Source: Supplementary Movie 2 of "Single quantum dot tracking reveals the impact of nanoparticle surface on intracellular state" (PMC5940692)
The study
The authors put fluorescent quantum dots (QDs, about 7-12 nm across, emission 605 nm) with five different polymer coatings into living cultured cells, and track single particles to measure their movement and brightness.

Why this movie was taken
It is one of a set with one movie per coating. This Chinese hamster ovary (CHO) cell received QDs coated with aCOOH, an amphiphilic polymer with carboxylic acids (negatively charged). Delivery was by osmotic pinosome lysis: 10 min in hypertonic medium with QDs, then 3 min in hypotonic medium meant to rupture the pinosomes. Left: a still brightfield image with nuclear stain (Hoechst, blue). Right: the real-time fluorescence movie of the QDs (white), by inclined-sheet (HILO) illumination, in one focal plane. Bromocresol green in the medium quenches QDs outside the cell. Brightness relates to the number of QDs in a spot; single QDs blink. The methods give 19.6 frames per second; no clock is printed, and many file frames are duplicates. Scale bar 10 µm.

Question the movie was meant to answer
How are aCOOH-coated QDs distributed in the cell after delivery, how bright are the spots, and do they move?

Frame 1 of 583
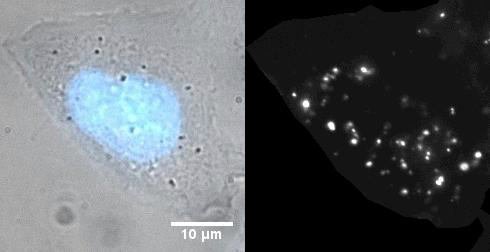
This CHO cell has taken up aCOOH-coated quantum dots by pinocytosis: in hypertonic medium it engulfs fluid and QDs into membrane-bound pinosomes, and the hypotonic step should swell and burst these, releasing QDs into the cytosol. Pinosomes that survive would normally be carried along microtubules and mature toward endosomes and lysosomes. The experiment asks which fate dominates. Freed single QDs should be dim, blink and diffuse, slowed by crowding and by binding to cell components, whereas trapped or clumped QDs should be brighter, steadier, and either confined or hauled by motors.

In this frame, the QDs lie in dozens of discrete spots of very unequal brightness. Little diffuse signal shows between them, but the display cuts off the faintest signal, so free single QDs could be hidden. The brightest spots probably hold many QDs, either retained in unruptured vesicles or aggregated in the cytosol; the faint ones could be single QDs, small groups or out-of-focus clusters. Many spots crowd the cytoplasm on one side of the nucleus, a pattern that would suit endosomes. More than a third overlap the nuclear outline, mostly along its margins and lower part, and probably lie above or below the nucleus. The thin cell tip is almost empty. Bromocresol green makes QDs outside the cell unlikely contributors. One frame cannot show motion or blinking, so release remains unproven.

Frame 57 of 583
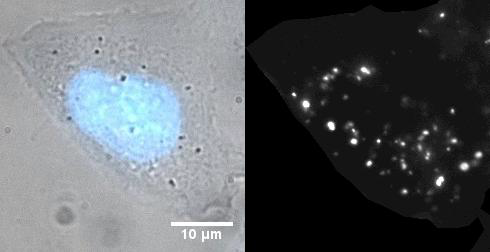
The QD-bearing structures are mostly held in place: over what is at most about three seconds, nearly every bright spot keeps its position and brightness, and none makes a clear long run. A free particle of about 10 nm would be expected to wander micrometres in that time, so these spots are probably QD-filled vesicles or aggregates, caged by the cytoskeleton and crowded cytoplasm or tethered to it. Freely diffusing QDs could still be present, blurred into the faint background.

The movement is local. In the cluster at the upper nuclear edge, neighbouring spots shift and separate by a few tenths of a micrometre, and a small doublet beside the nucleus repeatedly changes shape before appearing as one spot. This suits jostling within a confined space better than transport. A few dim spots fade and return, which could be blinking of small QD numbers or movement through the focal plane. The steady bright spots fit many QDs averaging out their blinking.

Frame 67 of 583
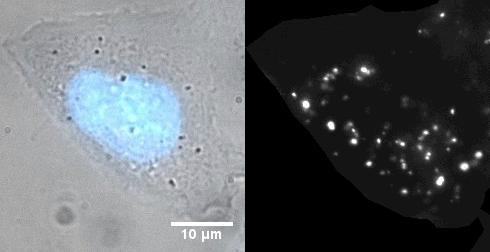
The QD-bearing structures stay confined over this interval, at most about half a second, and only small local shifts are visible. In the group at the upper nuclear edge, the brightest structure goes from elongated to a compact spot with a fainter neighbour now resolved beside it, while the dimmer companion below them changes shape. The large doublet deep in the cytoplasm also changes: its two bodies draw closer by roughly a tenth of a micrometre, and its narrow neck fills in. Most other bright spots keep their spacing, so these are changes within each group rather than drift of the cell.

Several QD-loaded vesicles or small aggregates probably sit close together in each group, jiggling in a shared cage of cytoskeleton and organelles. Small changes in depth or blinking of a weak member could also alter the outline. There is no directed run, and no spot visibly bursts or disperses, so the movie still cannot distinguish intact vesicles from aggregates in the cytosol.

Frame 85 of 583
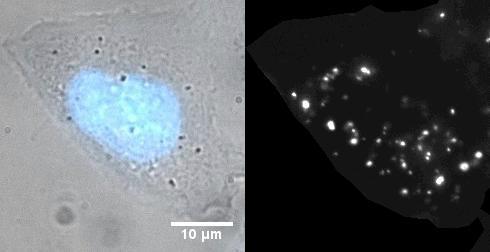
The QD-bearing structures remain caged over this interval, at most about a second, and the local shifts now look reversible. At the upper nuclear edge, the brightest structure has merged back with its neighbour into an elongated shape, so the earlier separation was probably a fluctuation within a tight group rather than vesicles parting. The large doublet keeps contracting until its two bodies form a more compact oval. A beaded chain of small spots rearranges around one compact spot. An isolated spot beyond the nucleus stretches and dims until two peaks about half a micrometre apart can be seen, then becomes compact again, so it probably holds at least two bodies. Each stays within a few tenths of a micrometre of its starting place, as expected of tethered vesicles or aggregates jostled by thermal and cytoskeletal forces.

Brightness changes mainly in the weaker spots: one overlapping the lower part of the nucleus dims slightly in place while two others brighten. Blinking of a few QDs or small movements in depth could explain this. The brightest structures stay steady, consistent with many QDs each, and none disperses.

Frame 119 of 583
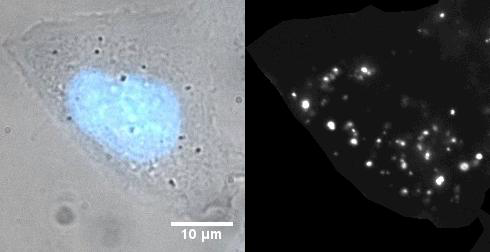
The QD-bearing structures stay confined over this interval, at most about two seconds, with no visible run or dispersal. At the upper nuclear edge, the brightest structure ends compact again with a fainter neighbour beside it, which repeats the earlier cycle and supports a tight group fluctuating in place.

In the crowded cytoplasm, two small neighbouring spots that were resolved draw into one elongated spot and remain close. This is probably jostling within a shared cage or a change in depth, and need not mean vesicle fusion. Farther from the nucleus, a bright structure creeps about a quarter of a micrometre while its larger neighbour holds still, so this is local movement rather than cell drift. Kinesin or dynein would typically carry cargo much farther in this time; slow shifting of the cytoskeleton or a tether is more likely.

The large bright structures remain steady, still consistent with many QDs each, but intact vesicles and cytosolic aggregates remain indistinguishable.

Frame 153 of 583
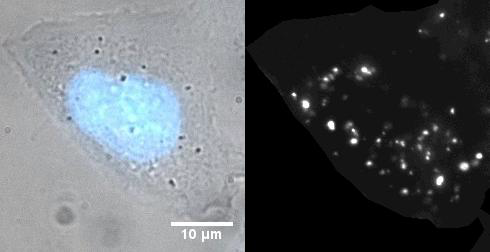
The QD-bearing structures remain caged over this interval, at most about two seconds, but the small ones in the crowded cytoplasm keep rearranging. An elongated structure there separates early into two compact spots that stay side by side. They were therefore probably distinct vesicles or aggregates in close contact, held by a shared tether or cage, although slight changes in depth could also reveal two neighbours. A second close pair nearby parts, merges and parts again, which suits reversible jostling and argues against its earlier overlap being fusion.

The largest structure in this region changes from a lobed to a smoother oval outline without leaving its place, as two touching QD-filled bodies would if they turned slightly. Near it, one weak spot dims early and stays faint, while its bright neighbours hold steady. Movement out of focus or blinking of a few QDs could explain this; no spreading signal appears that would indicate vesicle rupture.

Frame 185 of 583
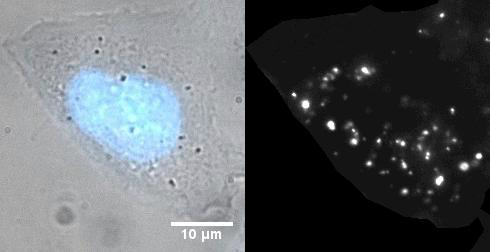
The QD-bearing structures remain caged over this interval, at most about two seconds, and the change is mostly in brightness among the weaker ones. In the crowded cytoplasm, a faint spot appears beside an elongated structure and stays visible to the end, a second weak spot also brightens, and a nearby brighter spot gradually dims. These opposing changes happen in place, so the whole cell has not simply shifted in depth. Individual vesicles or small aggregates are probably bobbing through the thin focal plane; blinking of a few QDs is possible, but would usually look more abrupt than the gradual dimming.

Elsewhere, one member of a close pair becomes brighter and more compact while its neighbour stays beside it. The largest structure regains a lobed outline, so its earlier smoothing was reversible, as expected if touching bodies rock within a cage. No structure makes a motor-like run or releases a spreading signal, so widespread release of mobile QDs remains unsupported.

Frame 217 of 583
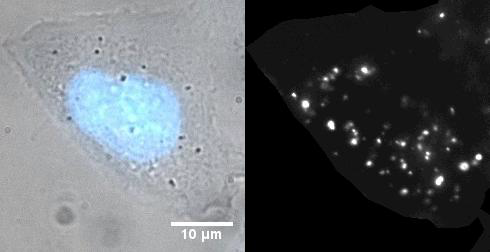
The QD-bearing structures remain caged over this interval, at most about two seconds, and the clearest change is in the isolated spot beyond the nucleus. It stays bright for most of the interval, then stretches into a two-lobed outline, and its peak falls by nearly half near the end without leaving its place. Its total signal falls less, by roughly a quarter within about half a second, so much of the fading comes from spreading over two bodies. Its neighbours keep their brightness, so this is a local event. Two linked vesicles or small aggregates tilting, or slipping partly out of the focal plane, fit best; partial blinking could add to it. Rupture is possible, but no spreading signal supports it.

In the cytoplasm farther from the nucleus, the bright structure that crept earlier shifts again, by about 0.15 micrometre in half a second, while its larger neighbour holds still. A slow pull by the cytoskeleton or a shifting cage would explain such a step. The largest doublet holds its place and lobed outline, as expected of a tethered, heavily loaded structure. No motor-like run appears.

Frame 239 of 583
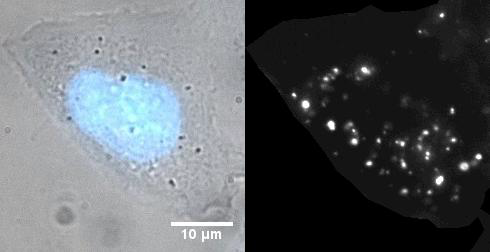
The QD-bearing structures remain caged over this interval, at most about a second, and the isolated spot beyond the nucleus that had just dimmed recovers in place. It regains its signal within about a quarter of a second, dips slightly, and is bright again at the end, though still elongated. This return makes the rupture considered in the last note unlikely, since released QDs would not be expected to reassemble at the same site. Two close vesicles or small aggregates rocking through the focal plane fit better, with blinking of a few QDs also possible.

Near the lower cell edge, a hazy spot sharpens and brightens over about half a second, while its brighter neighbour a few micrometres away barely changes. Gradual sharpening suits movement into focus more than blinking, and a change in one spot alone suggests that each body moves in its own cage rather than the cell shifting in depth. The largest doublet keeps its place and lobed outline. No structure makes a motor-like run or disperses, so local confinement still dominates.

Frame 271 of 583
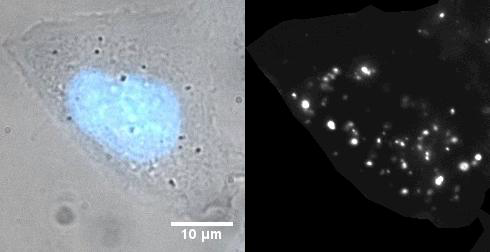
The QD-bearing structures remain caged over this interval, at most about two seconds, and the spot near the lower cell edge that had come into focus reverses. It loses most of its brightness within about a quarter of a second, lingers as a faint haze, recovers partly, dims again, and begins to brighten once more at the very end, always in the same place. A hazy remnant suits a vesicle or small aggregate slipping in and out of the focal plane better than all its QDs blinking off. Its neighbours do not follow these swings, so it probably bobs on its own in a separate cage.

In the thin cytoplasm on the far side of the nucleus, a small spot loses about half its signal over roughly half a second and stays dim. The gradual fall suits movement in depth, though a few QDs going dark in turn is possible. At the upper nuclear edge, the brightest structure becomes compact and then elongated again, another reversible cycle. The largest doublet keeps its place. None of this resembles rupture or motor transport.

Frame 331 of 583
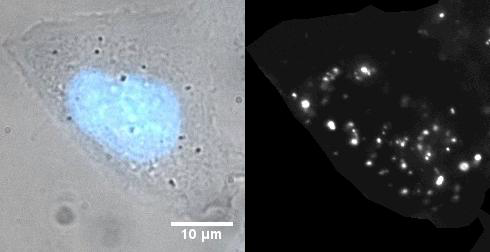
The QD-bearing structures remain caged over this interval, at most about three seconds, and the small ones show most of the change. In the crowded cytoplasm, a tight pair turns from lying end to end to a slight slant while its two members stay in contact. That suits two vesicles or small aggregates pivoting on a shared tether, since unconnected particles would probably have drifted apart. A nearby group, mostly two spots at first, ends as several small neighbours, probably because weaker members came into focus or blinked on.

The isolated spot beyond the nucleus stretches early and then ends dimmer and still in place, repeating its earlier cycle. Such recurrence again favours a body rocking through the focal plane over rupture. Beside the largest doublet, a faint companion draws out into a short tail pointing toward it, but the doublet keeps its place and brightness, so there is no sign that it is shedding QDs. No structure makes a motor-like run.

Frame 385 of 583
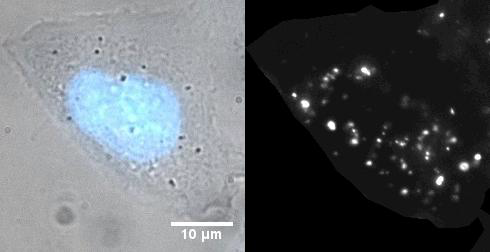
The QD-bearing structures remain caged over this interval, at most about three seconds, and again the small ones rearrange while the heavily loaded ones hold still. In the crowded cytoplasm, the tight pair that had slanted swings back to lie nearly in line with the cell's depth away from the nucleus, its members still in contact. This reorientation supports two vesicles or small aggregates pivoting on a shared tether or in one cage. The isolated spot beyond the nucleus briefly resolves, for about a third of a second, into a bright body and a weaker one about half a micrometre apart, and then closes up again. It is therefore probably a linked or co-caged pair too, with the weaker member moving in and out of view.

Toward the lower cell edge, one weak spot fades at the start and then flickers dimly in place, which suits slipping through focus better than rupture. The faint tail beside the largest doublet persists but does not spread, so it is probably a separate small body rather than shed QDs. No motor-like run appears.

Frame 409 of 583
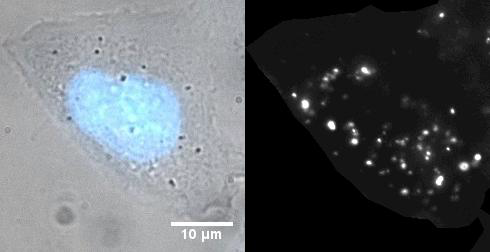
The QD-bearing structures remain caged over this interval, at most about 1.2 seconds, with only the smaller ones changing visibly. The isolated spot beyond the nucleus starts stretched, then draws in and ends compact and brighter at the same site. This is another recovery after dimming, so close bodies tilting back into focus are more likely than loss of QDs; recovery from partial blinking is also possible.

In a beaded group that overlaps the nuclear margin, probably above or below the nucleus, one member strengthens midway and then fades, leaving a chain of weak spots. A rise and fall this quick, without displacement, would suit blinking of a few QDs or bobbing in depth. In the crowded cytoplasm, the tight pair tips back to a slight slant with its members still close, so its earlier swing was reversible, as expected of bodies held in one cage. The largest doublet and its faint tail stay put, with no motor-like run or dispersal.

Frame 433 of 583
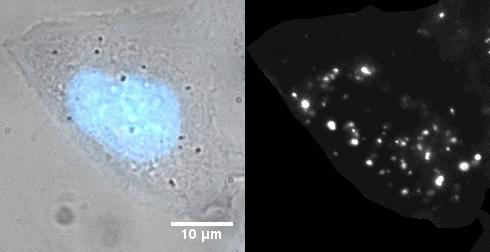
The QD-bearing structures remain caged over this interval, at most about 1.2 seconds, except for one newcomer. Where the cell runs out of the recorded field, beyond the nucleus, a place that had been dark gains a bright spot within about half a second, and it stays. A loaded vesicle or aggregate has either come in from the unseen part of the cell or risen into focus; the field edge hides which, so transport cannot be excluded there.

The tight pair in the crowded cytoplasm swings back into line early, then draws closer into one elongated, brighter body. This second swing to the same alignment strengthens the case for two vesicles or small aggregates pivoting on a shared tether or in one cage. Their overlap need not mean fusion, since similar pairs have merged and parted before. At the inner end of the beaded group, a small spot becomes distinct and stays visible, probably a weak member moving into focus or blinking on. The isolated spot beyond the nucleus dims in place near the end. The heavily loaded structures, including the largest doublet, hold position, and no motor-like run or dispersal is seen within the field.

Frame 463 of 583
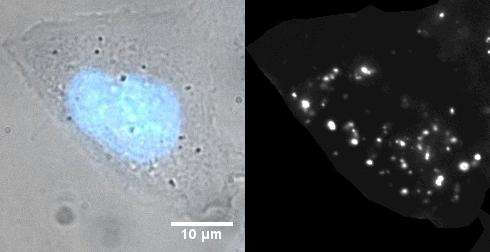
The QD-bearing structures remain caged over this interval, at most about 1.5 seconds, and the clearest change is a focus-like cycle near the lower cell edge. A hazy spot there stays weak early, then becomes small, compact and bright at nearly the same site and stays so to the end. A vesicle or small aggregate returning to the focal plane would explain the sharper outline; alternatively, one body may have sunk while a close neighbour rose. Blinking alone would not readily sharpen a spot.

In the crowded cytoplasm, the tight pair stays aligned and draws closer still, until its two members can no longer be told apart. They may be stacked more nearly in depth or pressed together; the outline alone cannot show fusion. In the beaded group, the main member strengthens toward the end. The isolated spot beyond the nucleus again dims and recovers in place, and the newcomer at the edge of the field persists. The heavily loaded structures hold still, with no motor-like run or dispersal.

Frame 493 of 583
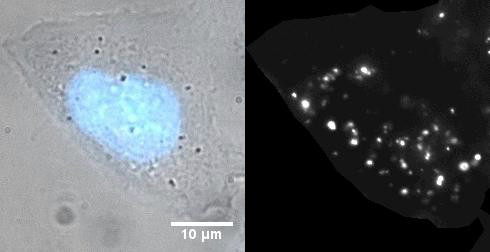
The QD-bearing structures remain caged over this interval, at most about 1.5 seconds, and the spot near the lower cell edge that had just sharpened reverses. It stays compact and bright for about the first half, then within roughly a quarter of a second spreads into a dim haze in place and remains so. This again suits a vesicle or small aggregate slipping out of focus: its QDs blinking off would dim the spot without broadening it, and rupture is unlikely given the earlier sharp-to-hazy cycles there.

In the crowded cytoplasm, a weak spot beside the tight pair fades midway and does not return, through blinking or a change in depth, while the pair stays in contact. An elongated structure in the beaded group becomes fainter and knobbly at the end, probably several small bodies turning slightly. The isolated spot beyond the nucleus dims once more in place. The heavily loaded structures hold their positions, with no motor-like run.

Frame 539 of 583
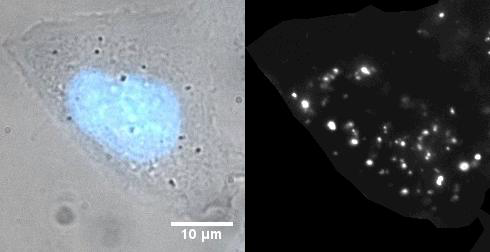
The QD-bearing structures remain caged over this interval, at most about 2.4 seconds, while several compact groups in the crowded cytoplasm loosen into their parts. One elongated structure resolves early into two close bodies that stay side by side, and a weak spot becomes visible next to them. Another bright structure holds together until the end, then appears as two smaller spots in contact. These are probably separate vesicles or small aggregates turning or shifting in a shared cage, because fragments of a ruptured vesicle would be expected to spread farther.

Closer to the nucleus, a hazy group gains a compact spot by mid-interval and keeps it, which suits a body rising into focus, while a member of a short chain nearby fades and stays weak, through blinking or a change in depth. The isolated spot beyond the nucleus brightens, then stretches and dims in place, as before. The largest doublet holds its position and brightness, and no motor-like run appears.

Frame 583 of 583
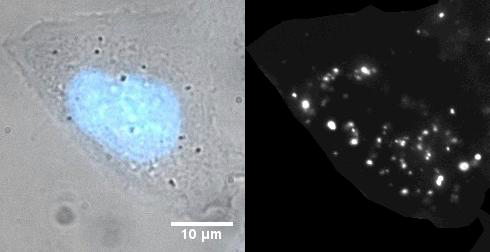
The QD-bearing structures end the movie still caged; over this last interval, at most about 2.3 seconds, only weaker ones change clearly. In the crowded cytoplasm, the tight pair repeatedly draws together and opens, ending as a short chain of at least three small bodies. It was therefore probably a cluster of several vesicles or aggregates, one previously hidden by overlap, depth or blinking, and its long overlap was not fusion. Farther from the nucleus, one spot fades to a haze in place and only partly recovers, while in the thin cytoplasm beyond the nucleus a hazy spot sharpens, both as expected of bodies bobbing through the focal plane. The spot that had appeared at the edge of the field fades nearly to background, leaving either the focal plane or the field.

Across the sampled frames, aCOOH-QDs remain mainly in discrete, unequally loaded structures that jostle locally, with no clear motor-like run or burst. This suits retention in vesicles or aggregation after release, but does not separate them. Any fast, freely diffusing single QDs could be too dim or blurred to see.

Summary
This CHO cell took up aCOOH-coated QDs in pinosomes, which the hypotonic step was meant to burst. Freed QDs should diffuse and blink; retained or aggregated ones should form brighter, steadier, confined spots. From frame 1, dozens of unequally loaded structures lie around and over the nucleus and in the cytoplasm on one side of it. Over the movie (about 30 s at the stated rate; no two successive frames are identical), nearly all bright structures keep their places: of 25 followed throughout, none ended more than about 0.35 µm from its start. One bright structure creeps that far in small steps, at about 5 to 6 s (frames 95 to 115) and 11 s (206 to 217), while its neighbour stays still. The largest doublet contracts early (frames 55 to 80), then slowly reopens and turns by roughly 15 degrees. Small groups part, pivot and draw together; a tight pair is hardly resolved from about frame 457 to 525 and then separates again. Weaker spots fade and return, probably by moving in depth or blinking. One isolated spot, dimming and recovering repeatedly from about frame 74 on, at times shows two bodies about 0.5 µm apart. One spot appears at the field's edge at about 21 s (frame 420) and fades by the end. I saw no clear motor-like run and no burst. Caging or tethering of vesicles or aggregates is the likely explanation.

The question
The movie answers this partly. The aCOOH-QDs lie in discrete spots around the nucleus, overlapping its margins and lower part, and in the adjoining cytoplasm (frames 1 to 583). Brightness is very unequal: the brightest, steady spots probably hold many QDs, while the dim ones could be single QDs, small groups or out-of-focus clusters. The display saturates on the brightest and cuts off the faintest signal, and no calibration is given here, so I cannot count QDs. The spots move only locally; comparing frames 1, 119, 271, 433 and 583 shows nearly the same pattern. In the companion movie of pZW-coated QDs, sparse dim spots wander by about half a micrometre in half a second, which the same tracking does not find here. The authors likewise describe high clustering and a large immobile fraction. The movie cannot tell unruptured vesicles from aggregates formed after release, and fast single QDs may be too dim or blurred to detect.

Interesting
1. QD-bearing structures make no clear long run within the field, although in A549 cells about a fifth of early-endosome motion states were directed and the rest trapped (PMC10939199). In that work, endosomes moved between trapped states by short steps, attributed to movement of the trap itself, which resembles the stepwise creep here. Osmotic shock may have stalled transport, or these may be tethered vesicles or cytosolic aggregates. I am confident of the absence, but the movie is short and the cause is a guess. Longer tracking with and without osmotic treatment, microtubule or actin disruption, and Rab, LAMP1 and galectin-3 markers would test it.

2. Close neighbours repeatedly part, pivot and reunite (frames 331 to 583), suggesting a shared tether or cage, whereas the spot near the lower cell edge brightens and fades independently of its neighbours a few micrometres away. Confidence is moderate, because blinking and depth changes also alter outlines. Fast 3D tracking could test whether motions within a group are correlated, and electron microscopy could reveal any shared membrane or scaffold.

3. The upper and central nuclear area is almost free of bright spots, yet more than a third of all spots overlap the nuclear outline, mainly its margins and lower part. These probably lie above or below the nucleus, in which case large carriers are excluded from it and collected nearby by earlier transport. Confidence is moderate in the pattern and low in the cause. Confocal stacks would test exclusion, and imaging from the moment of delivery would show how they gather.

